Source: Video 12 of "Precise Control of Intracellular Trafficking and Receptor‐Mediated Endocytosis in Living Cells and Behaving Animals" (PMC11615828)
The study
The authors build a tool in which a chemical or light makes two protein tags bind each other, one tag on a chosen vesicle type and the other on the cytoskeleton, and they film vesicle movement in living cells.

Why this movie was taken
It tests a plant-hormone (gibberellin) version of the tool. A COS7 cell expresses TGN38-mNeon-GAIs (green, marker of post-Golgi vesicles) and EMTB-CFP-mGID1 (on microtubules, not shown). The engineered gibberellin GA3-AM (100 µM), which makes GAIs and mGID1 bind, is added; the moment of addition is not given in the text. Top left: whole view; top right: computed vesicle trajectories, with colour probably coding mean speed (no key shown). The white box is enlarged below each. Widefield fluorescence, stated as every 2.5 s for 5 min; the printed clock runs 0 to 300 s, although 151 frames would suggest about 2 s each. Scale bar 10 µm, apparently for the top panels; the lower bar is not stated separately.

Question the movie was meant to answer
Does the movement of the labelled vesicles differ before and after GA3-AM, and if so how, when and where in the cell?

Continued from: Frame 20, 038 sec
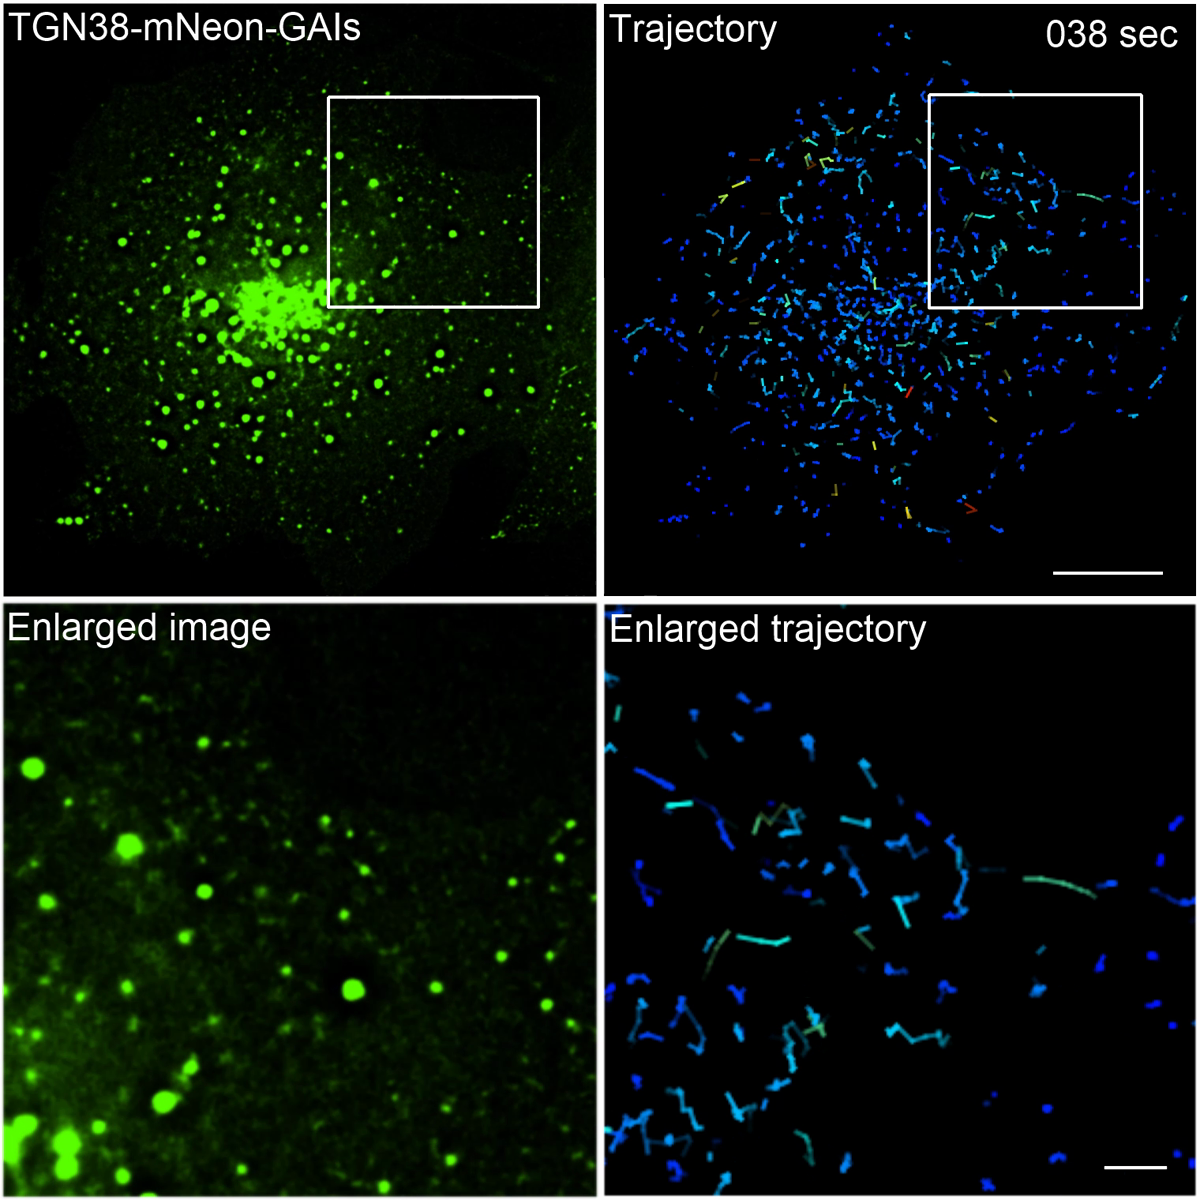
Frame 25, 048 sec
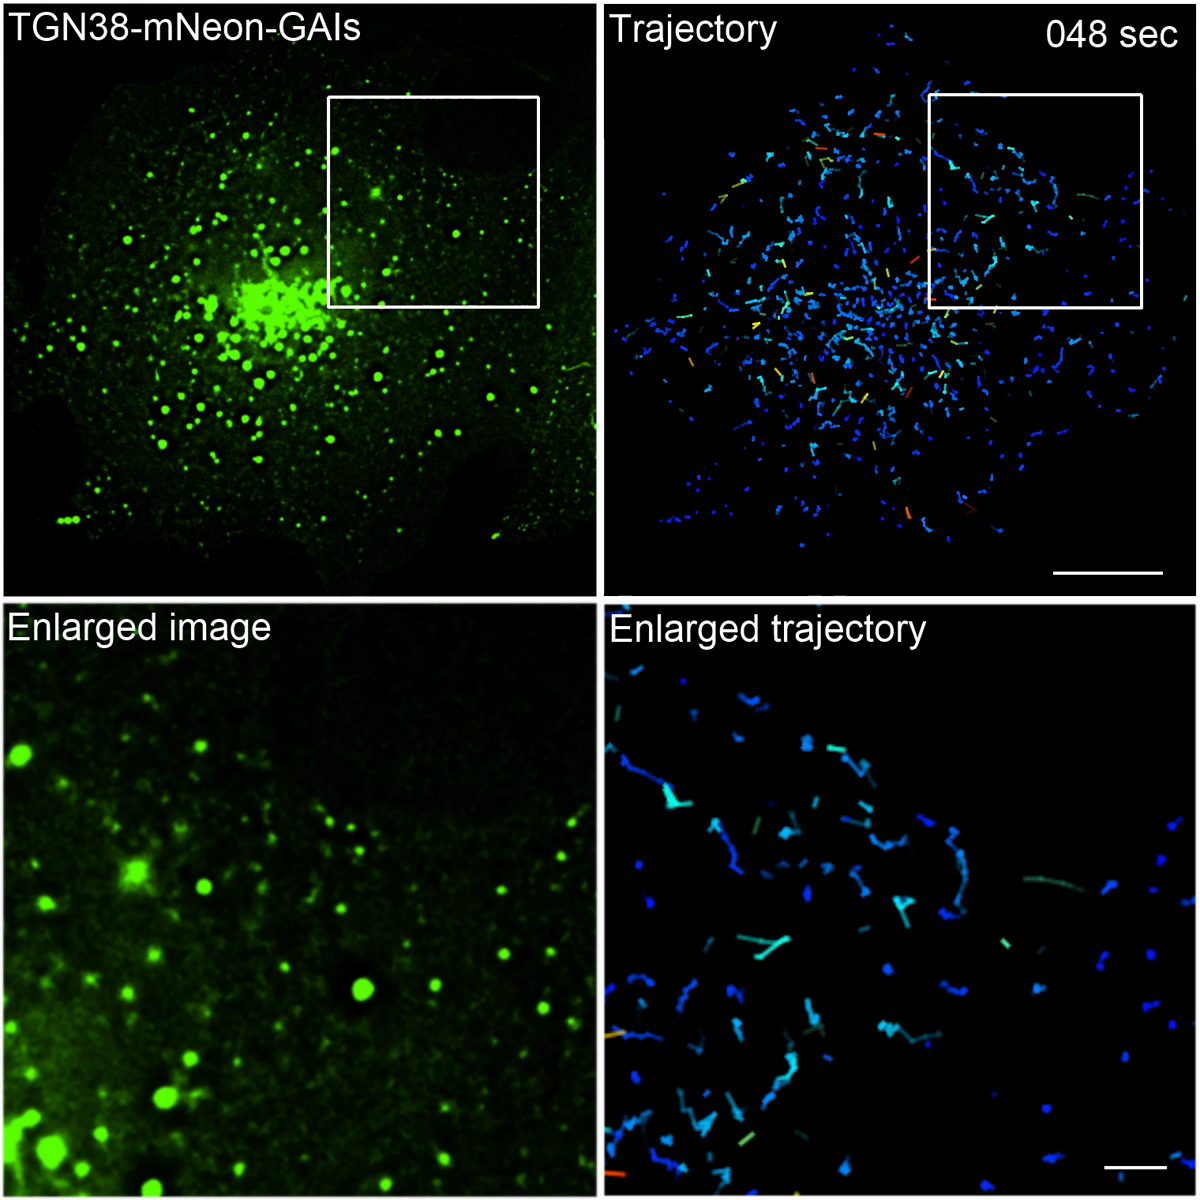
Motors still start and stop individual carriers, while one large vesicle near the cell centre loses its crisp outline and then looks ragged. It drifts about 0.9 µm, partly inward, is compact at 42 s, turns irregular by 44 s, and carries a ragged halo at 46–48 s around a core that stays bright. The same vesicle wore an equally strong halo at 32–36 s and regained a clean edge by 42 s. A reversible cause is therefore likely, such as a change of height in the cell or short tubules extending and retracting. Fusion with the plasma membrane fits poorly, because TGN38-mNeon-GAIs released into the surface would not return. Neighbouring vesicles stay sharp, so the whole cell has not defocused.

A medium vesicle is nearly still until 44 s, then steps about 0.9 µm inward in 2 s (roughly 0.45 µm/s) and stops again, as a brief dynein-driven run would do. The large outer vesicle creeps outward by about 0.3 µm, and many edge puncta barely move.

Older trajectories fade or vanish while short, fast ones appear elsewhere, so the shorter tracks are not evidence of GAIs–mGID1 braking.

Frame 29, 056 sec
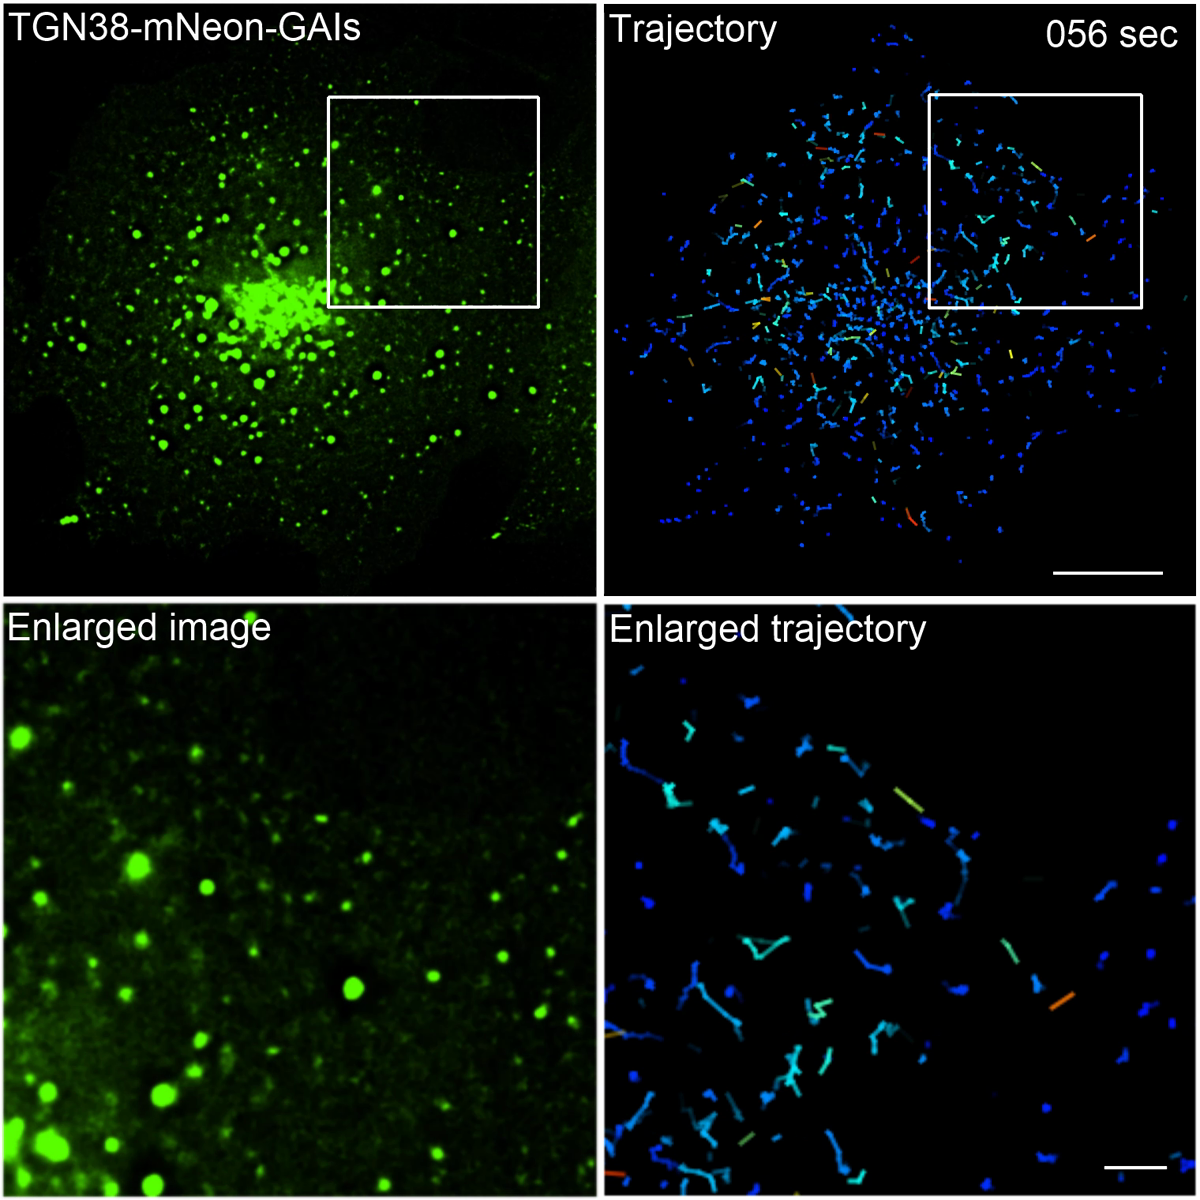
The large vesicle with the ragged halo survives as a compact body. Its halo shrinks by 52 s and is mostly gone by 54-56 s, while the vesicle shifts less than 0.5 µm. As after its earlier halo at 32–36 s, the membrane ends up back in one round vesicle, as expected for a brief change of height, or for short tubules extending and retracting, rather than discharge at the cell surface.

Nearby, a faint small carrier beside another large vesicle overlaps a medium vesicle at 54 s, and the two are separate again by 56 s. That is most simply brief contact or passing, not merging.

Transport continues in both directions. A large vesicle in the inner cytoplasm drifts about 0.6 µm outward over the interval, while a bright carrier enters the enlarged region near the cell edge after 50 s and creeps inward. The large outer vesicle, earlier creeping outward, now slips about 0.3 µm inward. New short, fast tracks also appear in the outer cytoplasm, so GAIs–mGID1 tethering still shows no general effect.

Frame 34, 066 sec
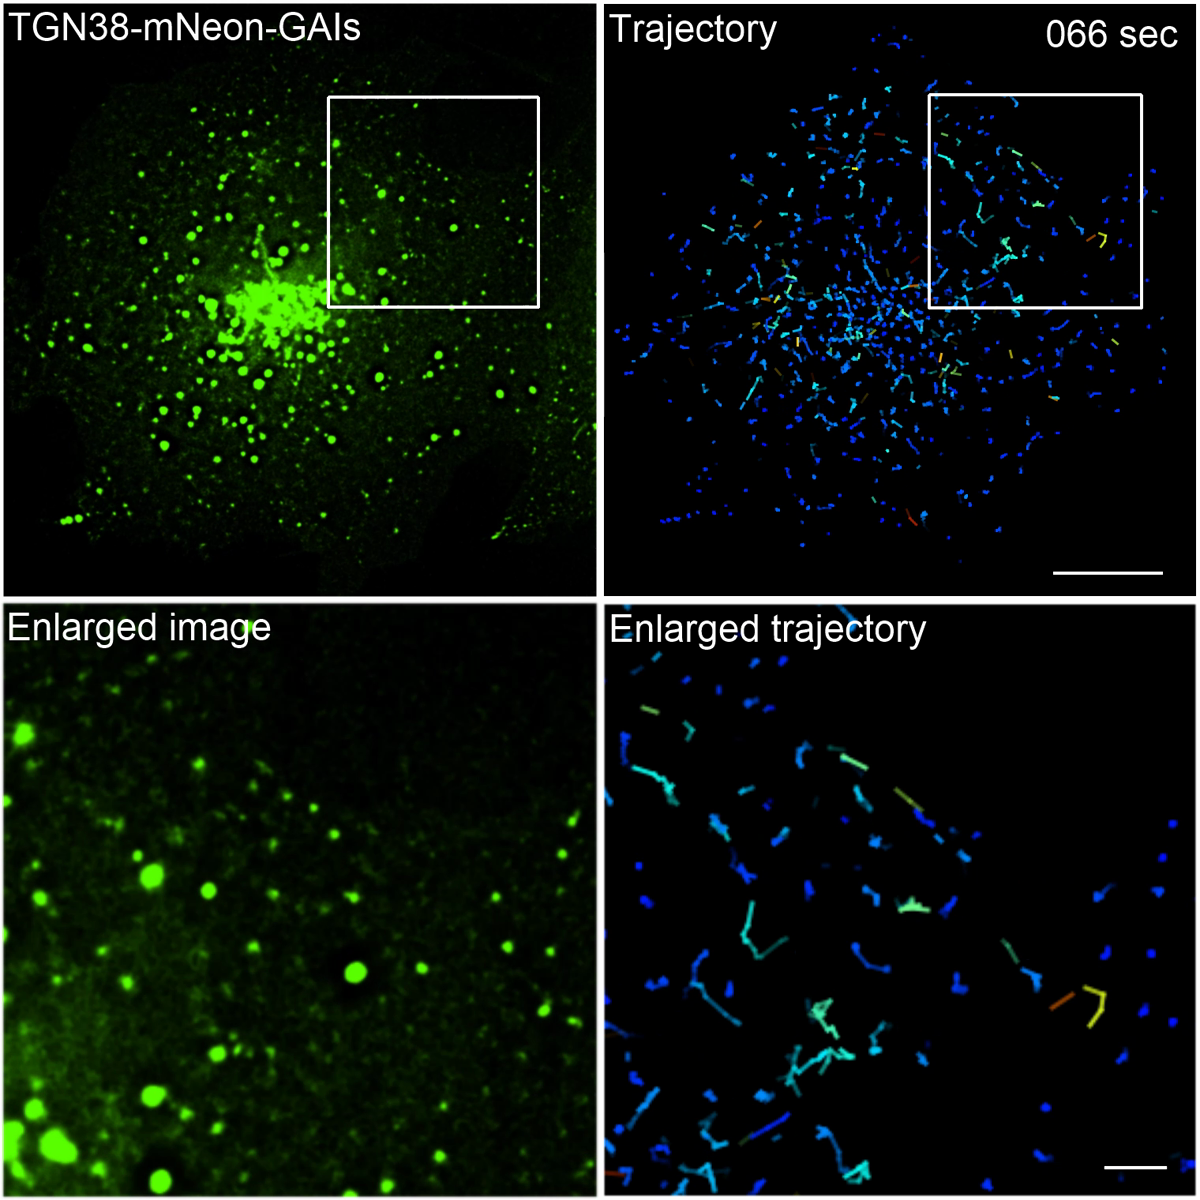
The cell's carriers are still under motor drive, and one run comes late enough to matter for the drug question. Below the large vesicle that had earlier looked ragged, a small carrier creeps until 60 s, then runs outward at roughly 0.4 µm/s. It is lost against the large vesicle at 64 s, and a similar punctum sits on the far side at 66 s. Passing is the simplest reading, probably a kinesin-driven run, but identity through the overlap is not certain. The large vesicle itself shifts only about 0.5 µm.

Near the cell margin, another punctum is still until 62 s, covers about 0.9 µm in 2 s, then slows. The large outer vesicle turns outward again, creeping about 0.5 µm without bursts.

By 66 s a few small puncta form a short row along that margin. They may share a microtubule, but with runs still starting, this is too little to show GAIs–mGID1 capture.

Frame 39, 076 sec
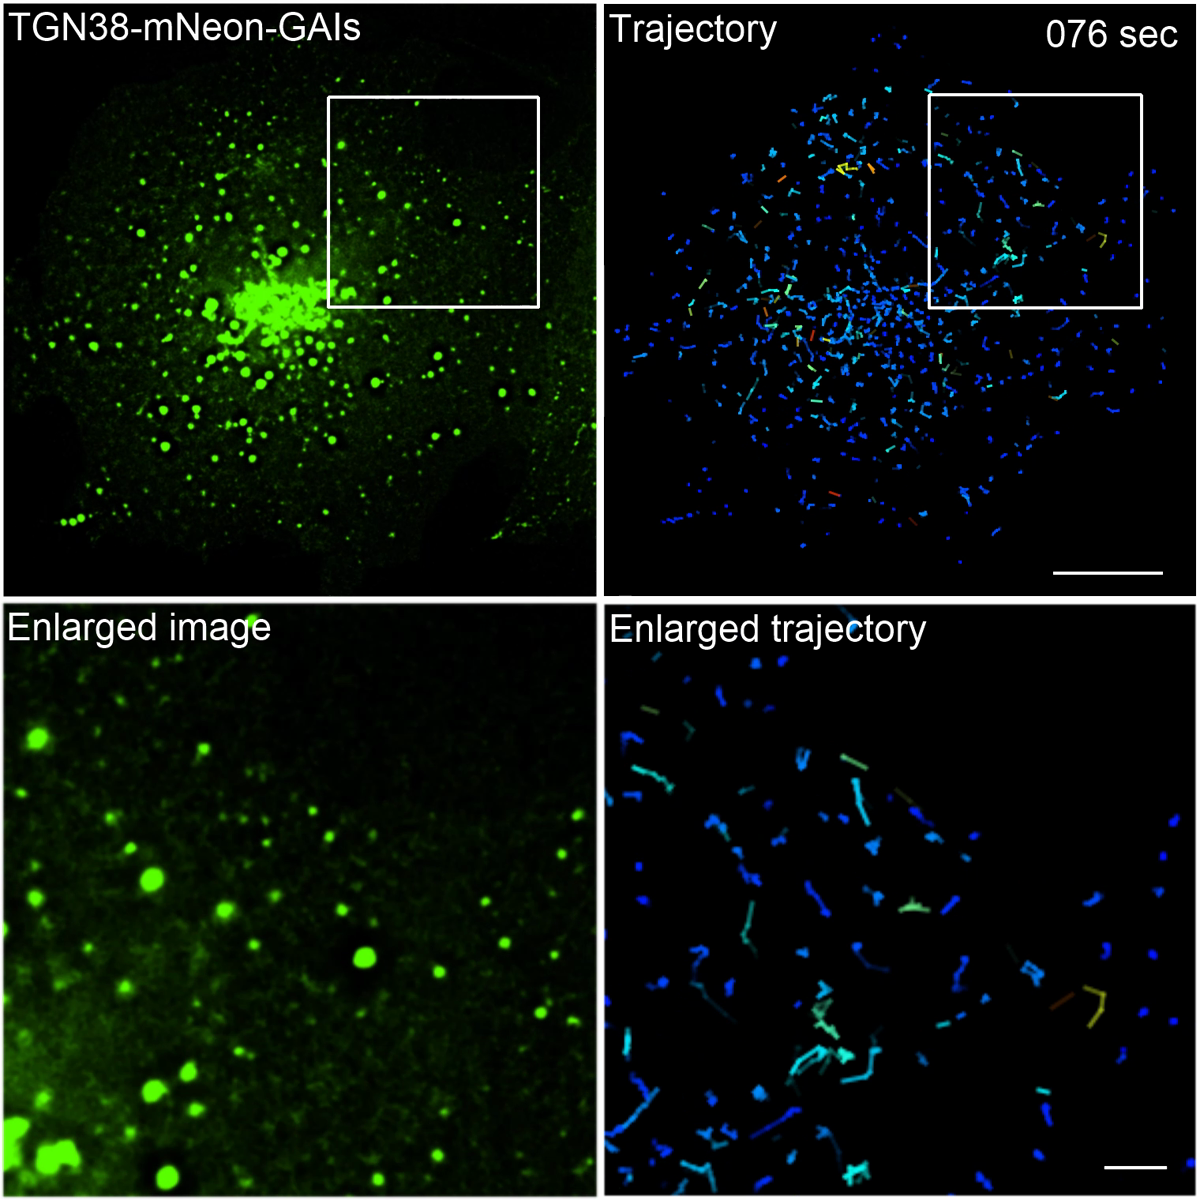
Motors on individual carriers are still engaging and releasing independently, so a shared GAIs–mGID1 brake is still not evident. A medium vesicle in the inner cytoplasm barely moves until 72 s, then runs inward for about 1.2 µm in 4 s, reaching roughly 0.35 µm/s, probably under dynein. It ends close beside a large vesicle, but the two remain separate.

Farther out, another medium vesicle makes most of its roughly 0.8 µm move at 68–70 s and then stops. It travels sideways to the cell's radius, so the direction does not tell which motor pulled it. The large outer vesicle creeps outward until about 70 s and stalls, while its small neighbour steps outward at 70–72 s and also settles. These stops fall close together, as early tethering might produce, but a small punctum nearby steps inward at 72–74 s, so ordinary pausing is as likely.

The short row at the margin does not last: two puncta stay put while others fade or shift. This weakens the idea that the row marked capture along a microtubule.

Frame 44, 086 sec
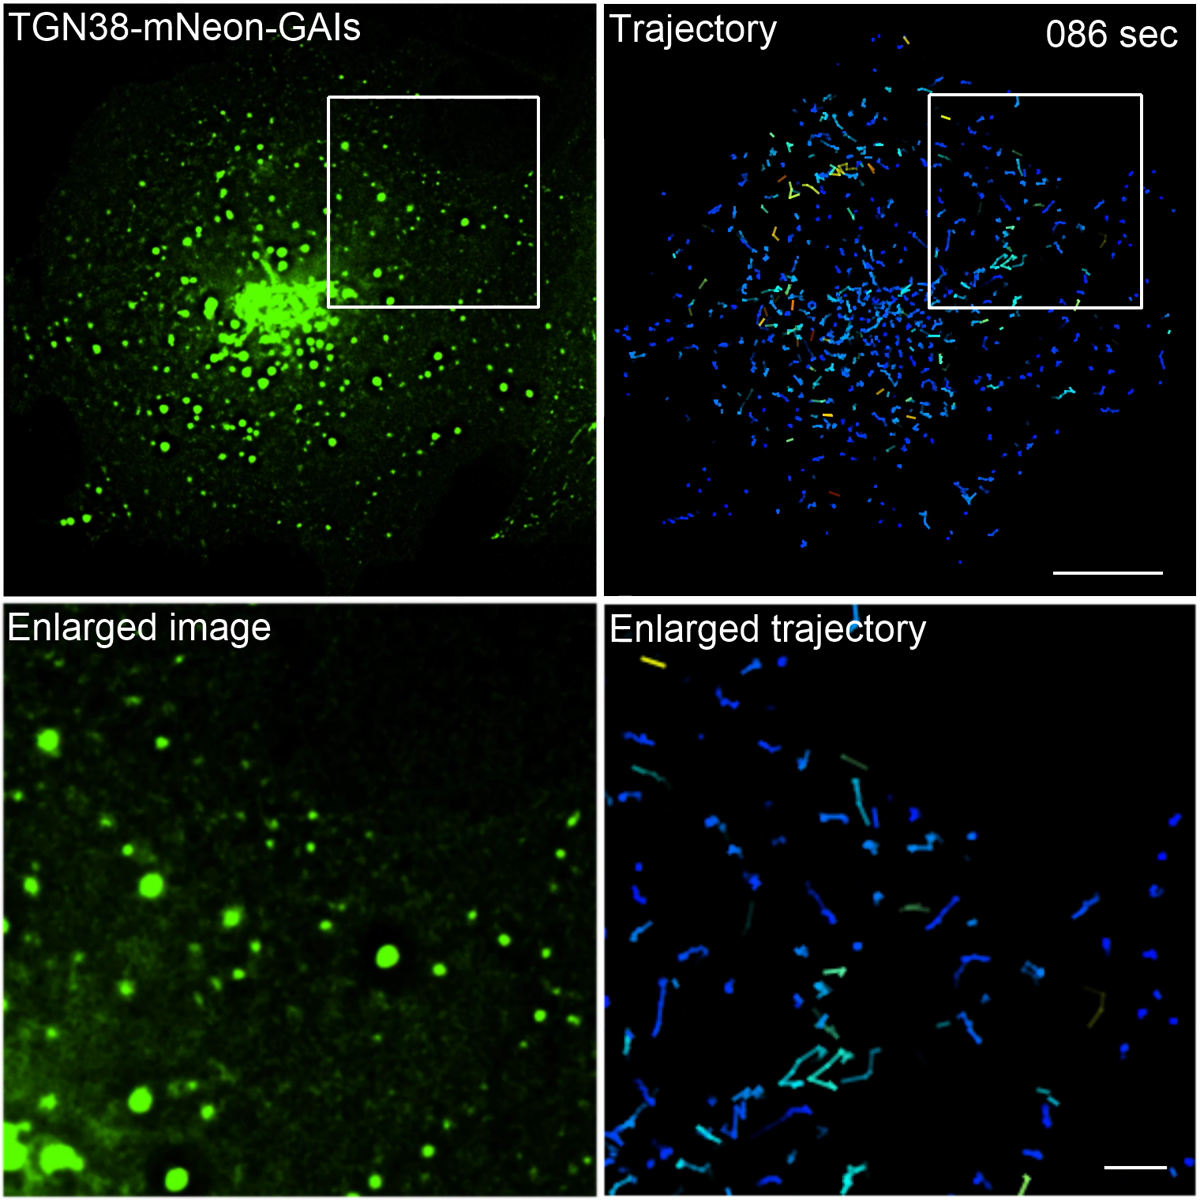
Motor engagement on individual carriers still sets the pace, and the large outer vesicle, which had stalled around 70 s, shows that its stop was not lasting. It stays put until 80 s, then creeps outward about 0.7 µm by 86 s. A firm GAIs–mGID1 tether would make such a restart less likely, so the clustered stops I noted at 76 s look more like ordinary pausing.

Near the cell margin, a small carrier steps about 1 µm in the first 2 s (roughly 0.5 µm/s), then slows and nearly stops, a brief motor run ending.

Nearer the centre, the medium and large vesicles that had ended up side by side touch by 80 s, and by 86 s only one compact body is resolved there. Fusion or docking is possible, but it is not clearly larger than the large vesicle was, and stacking in widefield would look the same; an earlier apparent merger separated again.

Fast tracks also newly appear elsewhere, so no shared brake is evident.

